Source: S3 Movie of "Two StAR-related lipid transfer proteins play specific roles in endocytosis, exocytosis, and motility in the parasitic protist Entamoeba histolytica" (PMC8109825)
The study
The authors examine EhLTP1 and EhLTP3, two proteins with a START lipid-transfer domain, in E. histolytica trophozoites, the motile form of the amoeba that causes human amoebiasis. They silence or overexpress each gene, test uptake, secretion and movement, and film the GFP-tagged proteins in live amoebae.

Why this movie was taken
These amoebae can take in dead host cells whole (phagocytosis) or nibble pieces off live ones (trogocytosis). This movie belongs to the phagocytosis set. Trophozoites expressing GFP-EhLTP1 (green) were mixed with CHO (hamster) cells that had been killed beforehand and stained with CellTracker Blue (blue). GFP shows where the tagged protein is; blue marks the CHO cells and material from them. Single panel, 512 by 512 pixels, 21 frames, filmed at 35 °C on a Zeiss LSM780 with a 63x oil objective. Frame interval and scale are not given for this movie, and the two end frames show no clock or scale bar.

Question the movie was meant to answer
Where is GFP-EhLTP1 in the amoeba while it deals with dead CHO cells, and does its distribution change over time?

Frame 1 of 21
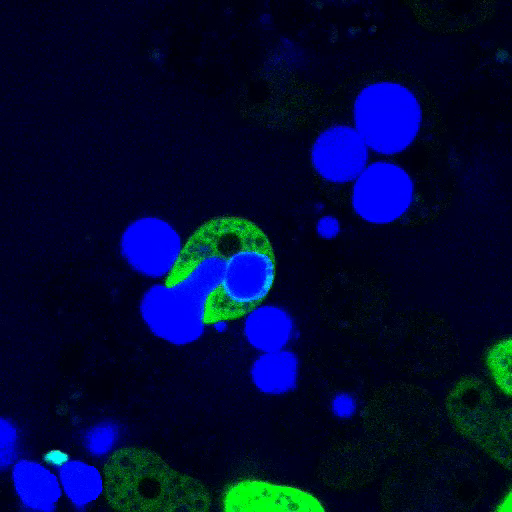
Entamoeba trophozoites feed by wrapping actin-driven pseudopods around a target, sealing the cup into a phagosome, then changing that compartment's membrane and contents for digestion. In other work on this amoeba, PtdIns3P marks the bottom of the cup and the new phagosome, while PtdIns(3,4,5)P3 marks pseudopods and cups [PMC6563779]. EhLTP1 carries a START domain, a fold that shelters a lipid while moving it between membranes, so the movie asks which of these places draws it in.

The central amoeba shows two stages at once. It has already enclosed one CellTracker-loaded CHO body, and it is swallowing a second: the prey narrows into a tongue inside the amoeba while its bulk bulges outside, probably squeezed by the contracting cup. GFP-EhLTP1 is concentrated in the two arms gripping this prey, one on the nucleus side and one opposite, at about 1.5 times its level in the cytoplasm between vacuoles. Arm cytoplasm free of vacuoles would raise the signal somewhat, but enrichment at the cup's leading edge is the better reading. The deep cup wall has no such enrichment. Nor does the enclosed phagosome: its apparent rim is CellTracker glow over ordinary cytoplasm, where GFP is no brighter than between vacuoles.

Elsewhere GFP fills the cytoplasm and is excluded from small vacuoles and a larger round body, probably the nucleus. Neighbours express very different amounts, so only contrasts within one cell are informative. One very weak expresser already appears to hold three CHO cells, and others remain available nearby.

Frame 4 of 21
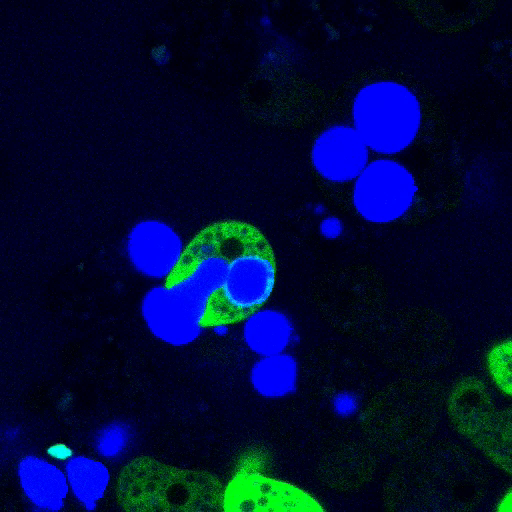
The central amoeba's second uptake goes on slowly: the prey inside the cup occupies about a tenth more area, mainly because the tongue broadens, while the bulk outside loses about a twentieth. The arm opposite the nucleus creeps along the prey and the nucleus-side tip barely moves, so the mouth stays as wide as before. Probably the cup grips and squeezes a bulky target, and feeding it through the narrow neck is the slow step.

GFP-EhLTP1 stays concentrated in both arms, about 1.6 times its level between vacuoles, so it is held at the leading edge while the cup is open rather than arriving as a brief pulse. The inner wall of the cup and the surface of the enclosed phagosome remain at or below the level of the vacuole-free cytoplasm. That pattern differs from PtdIns3P, which in other work gathers at the bottom of the open cup [PMC6563779], and would suit a cue confined to the advancing lips.

A strongly expressing neighbour pushes out a blunt, GFP-filled protrusion without touching visible prey. GFP therefore enters protrusions without visible prey contact, but this one is hazy, probably out of focus, so it cannot show whether the protein is enriched there.

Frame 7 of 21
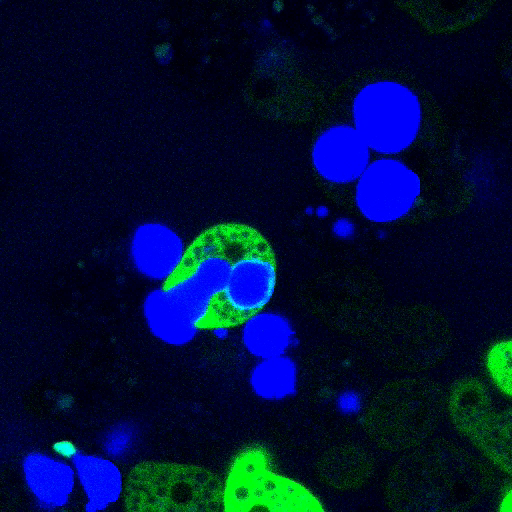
The central amoeba draws in its second prey a little faster: the enclosed part grows by about 15 per cent and the bulk outside shrinks by a similar share, as both arm tips slide further along the CHO cell. The tongue broadens more than it deepens. The cup is probably still advancing at its lips by actin-driven extension around prey too wide for its neck.

GFP-EhLTP1 remains strongest in these two arms and still marks neither the deep wall of the open cup nor the enclosed phagosome, where GFP stays below the level between vacuoles. The arm opposite the nucleus looks brightest where it meets the prey, but GFP and CellTracker overlap there, so enrichment of the arm does not prove binding to the prey-facing membrane. GFP brightens across the whole amoeba and in weak neighbours too, which points to a change of focal plane rather than a new burst of recruitment.

The strongly expressing neighbour's protrusion has become well defined, and a small vacuole now lies inside it, so vesicle-bearing cytoplasm is following the front forward. Its GFP is too near saturation to compare tip with body. The three CHO cells inside the very weakly expressing amoeba stay intact; its GFP is too faint to judge enrichment around them.

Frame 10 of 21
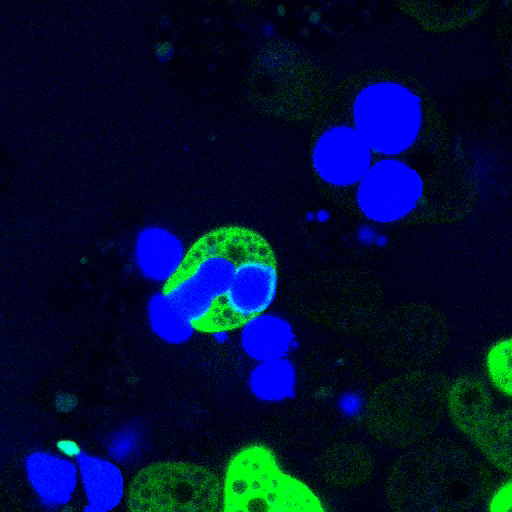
The central amoeba is still drawing in its second CHO cell. The arm opposite the nucleus advances along the prey and its tip becomes blunter, while the part bulging outside loses about a quarter of its area in this plane; the other tip hardly moves, and the enclosed part gains only slightly. Probably the lips are extending over the prey more than the prey is being pulled deeper. A CHO cell that is not being swallowed shrinks a little too, so a focal shift accounts for some of the loss outside.

Faint GFP now appears over the stretch of prey between the arms, while its CellTracker signal stays as strong as elsewhere. Thin cytoplasm is therefore probably wrapping the prey above or below the plane; the frames do not show that the neck has thinned it. GFP-EhLTP1 stays concentrated in the arms and absent as a rim from both the deep cup wall and the closed phagosome. A small vacuole near the probable nucleus still carries faint CellTracker without an obvious GFP rim; it may hold prey material from earlier uptake.

The strongly expressing neighbour's protrusion widens with little further lengthening, and several vacuoles now occupy it, so it is filling with ordinary vesicle-bearing cytoplasm.

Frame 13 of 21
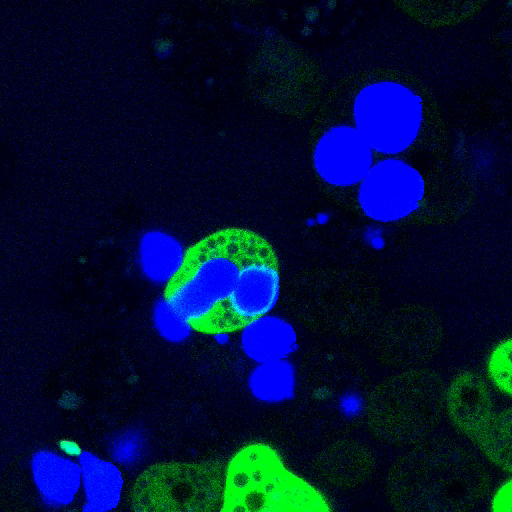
The central amoeba is closing its mouth on the second CHO cell. The two lips have drawn closer, narrowing the gap between them by about a third, and the nucleus-side lip has become blunter, while the CellTracker-loaded bulk outside shrinks by nearly a third. The inner lobe is rounder, but the total prey inside does not grow, so the loss outside is not matched by prey being pulled in. The lips are probably extending over it, and the large round body among the vacuoles has become less distinct, so a shift in focal plane also exaggerates the loss. The cup is not sealed: prey still joins inside to outside.

GFP-EhLTP1 keeps its enrichment at the two lips as they converge, which places it at the site of closure rather than on the deep wall or the older phagosome, neither of which has a rim above ordinary cytoplasm. GFP over the prey near the mouth has strengthened and now forms a faint bridge between the lips. This is probably cytoplasm covering the prey above or below the plane, so it is not clear recruitment.

The strongly expressing neighbour's protrusion advances little, and the three CHO cells in the weak amoeba stay round, without visible breakdown.

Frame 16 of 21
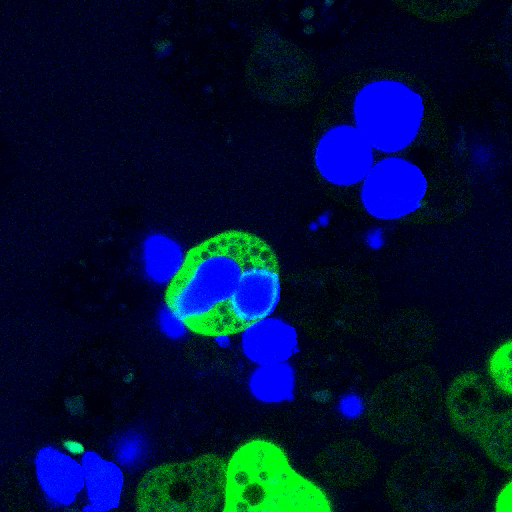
The central amoeba is bringing its lips together behind the second CHO cell, and in this plane GFP-bearing cytoplasm now bridges the mouth. The bridge strengthens step by step until its GFP reaches about the level of ordinary cytoplasm, and it separates most of the inner prey from the bulk outside, which has lost about half its area. The inner prey keeps about the same area and has a more rounded outer end, as expected if actin-driven lip extension and neck constriction are finishing the cup. A connection above or below the plane remains possible, so neither sealing nor severing of the prey is shown.

GFP-EhLTP1 remains strongest in the converging lips, so it follows the closing edge of the cup. A mixed GFP and CellTracker edge borders the new compartment near its mouth, probably overlapping cytoplasm. Its deep wall and the older phagosome show no GFP above the level between vacuoles. Small vacuoles now enter the nucleus-side arm, yet the cytoplasm between them stays bright. Absence of vacuoles therefore need not explain all of the arm signal, though this signal is too near saturation to measure the excess.

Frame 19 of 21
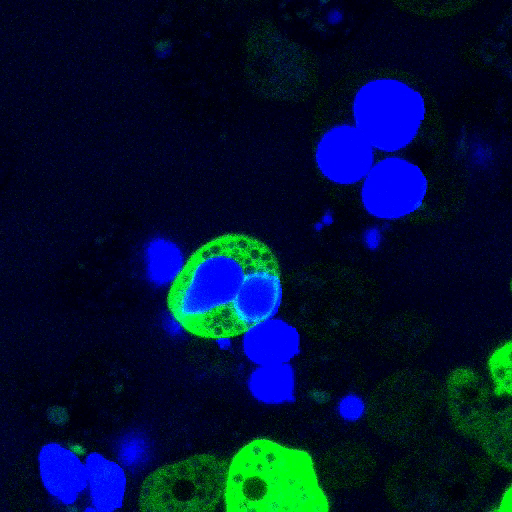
The central amoeba has closed its cup around the second CHO cell, at least in this plane: a continuous, bright band of GFP-bearing cytoplasm now separates the prey from the outside, and the amoeba's outline bulges smoothly where the mouth was. The enclosed prey keeps a tapered end toward that band, a trace of the former neck. Outside, the remnant fades to a trace without any clear gain in the area inside, so it may have been drawn in out of view, pinched off or left the focal plane.

GFP-EhLTP1 is brightest along this closing side, where the two lips have merged, so its enrichment persists through apparent closure. The rest of the new phagosome's wall and the older phagosome show no rim brighter than the cytoplasm between vacuoles. Other work on this amoeba offers a parallel: GFP-EhPTEN1 gathers at the tip of the cup around dead CHO cells and then on the closing side of the phagosome, where free GFP does not concentrate [PMC9122207].

The strongly expressing neighbour pushes out a second shoulder beside its earlier protrusion, broadening its front. A moderately expressing amoeba near it has just formed a rounded pseudopod filled with GFP brighter than its body, without visible prey, which suggests that the protein or protein-rich, vacuole-free cytoplasm also enters fronts used for movement.

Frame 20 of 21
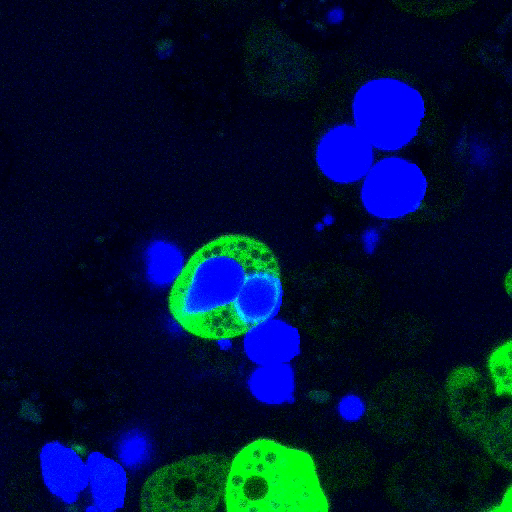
The central amoeba keeps its second CHO cell enclosed, and little else changes over this single step. The GFP-bearing band across the former mouth stays continuous, and the prey keeps its tapered end, so it has not yet rounded up after the squeeze. The CellTracker trace outside fades a little more, with its fate still unclear.

GFP-EhLTP1 stays brightest along the closing side, so no release from the closure site is seen one frame later, though the signal there is too near saturation to show a modest drop. The rest of the new phagosome's wall and the older phagosome still show no rim above ordinary cytoplasm. The protein therefore seems tied to the advancing and closing edge of the cup rather than to the finished phagosome; the lipid or partner that holds it there is not visible.

A moderately expressing neighbour enlarges its new pseudopod, and GFP in it rises to well over twice the mean of the body. Some of that contrast comes from vacuoles lowering the body's mean, but the front also exceeds the body's brightest cytoplasm, which fits enrichment at protrusions without prey. Other CHO cells lie against the central amoeba without a visible new cup in this plane.

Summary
Entamoeba trophozoites swallow prey by extending lips, probably actin-driven, around it, sealing the cup and remodelling the new phagosome for digestion. The frame interval is unknown, so times are frame numbers; the last frame is incomplete.

At frame 1 the central amoeba already held one enclosed CHO body and was gripping a second by its narrowed part. Uptake went on steadily: prey inside the cup grew by about a third up to frame 10, mostly by broadening, then stayed level while the part outside kept shrinking. The lips converged from frame 11, GFP-bearing cytoplasm bridged the mouth by frames 15–16, and by frames 18–20 a continuous bright band covered it in this plane. Focus drifted, and a CHO cell not being swallowed also lost over a third of its area, so some of the shrinkage outside is a change of plane.

A strongly expressing neighbour extended and broadened a protrusion, a moderately expressing one formed a GFP-rich pseudopod in frames 19–20, and three probably ingested CHO cells in a weakly expressing amoeba stayed intact.

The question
GFP-EhLTP1 is mostly cytoplasmic and concentrates in the arms of the phagocytic cup. In frames 1–4, before saturation limits the comparison, the arms are about 1.5–1.6 times as bright as cytoplasm between vacuoles. The signal follows the lips as they meet and remains on the closing side through frame 20. Neither the deep cup wall nor the older phagosome has a GFP rim; the older one's apparent rim is CellTracker glow over cytoplasm no brighter than elsewhere. Distribution therefore shifts with the cup's edge, favouring a role in extending and closing the cup over later maturation. Vacuole-free cytoplasm may add to the arm signal, but in the companion film of amoebae expressing free GFP, without prey, the brightest areas exceed the cytoplasm between vacuoles by only about 1.1 times on average, against about 1.4 here on the same measure. One plane, saturation in later frames and one informative amoeba limit the conclusion.

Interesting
1. The leading edge of one cup is enriched while its base is not. In other work PtdIns3P gathers at the base of the open cup and PtdIns(3,4,5)P3 on pseudopods and cups [PMC6563779], so EhLTP1 may follow a lip-restricted lipid or actin-linked partner instead of PtdIns3P. The contrast is clear; the cause is a guess. Unsaturated films with lipid sensors and a START-domain mutant would test it.

2. Prey outside disappears after frame 10 without equal gain inside. The amoeba may cover the prey above and below the plane, or cut off a remnant, which would blur phagocytosis and trogocytosis. Confidence is moderate for out-of-plane engulfment and low for cutting. Fast 3D imaging with actin and prey-membrane markers, with and without myosin inhibition, would separate these.

3. The moderately expressing neighbour's pseudopod also becomes GFP-rich without visible prey. EhLTP1 may serve protrusion in general, with the cup's lips as one case. Confidence is moderate because the pseudopod is not saturated but appears in only two frames. Longer films comparing GFP-EhLTP1 with free GFP in pseudopods and cups of the same size, and scoring protrusion in EhLTP1-silenced amoebae, would test this.

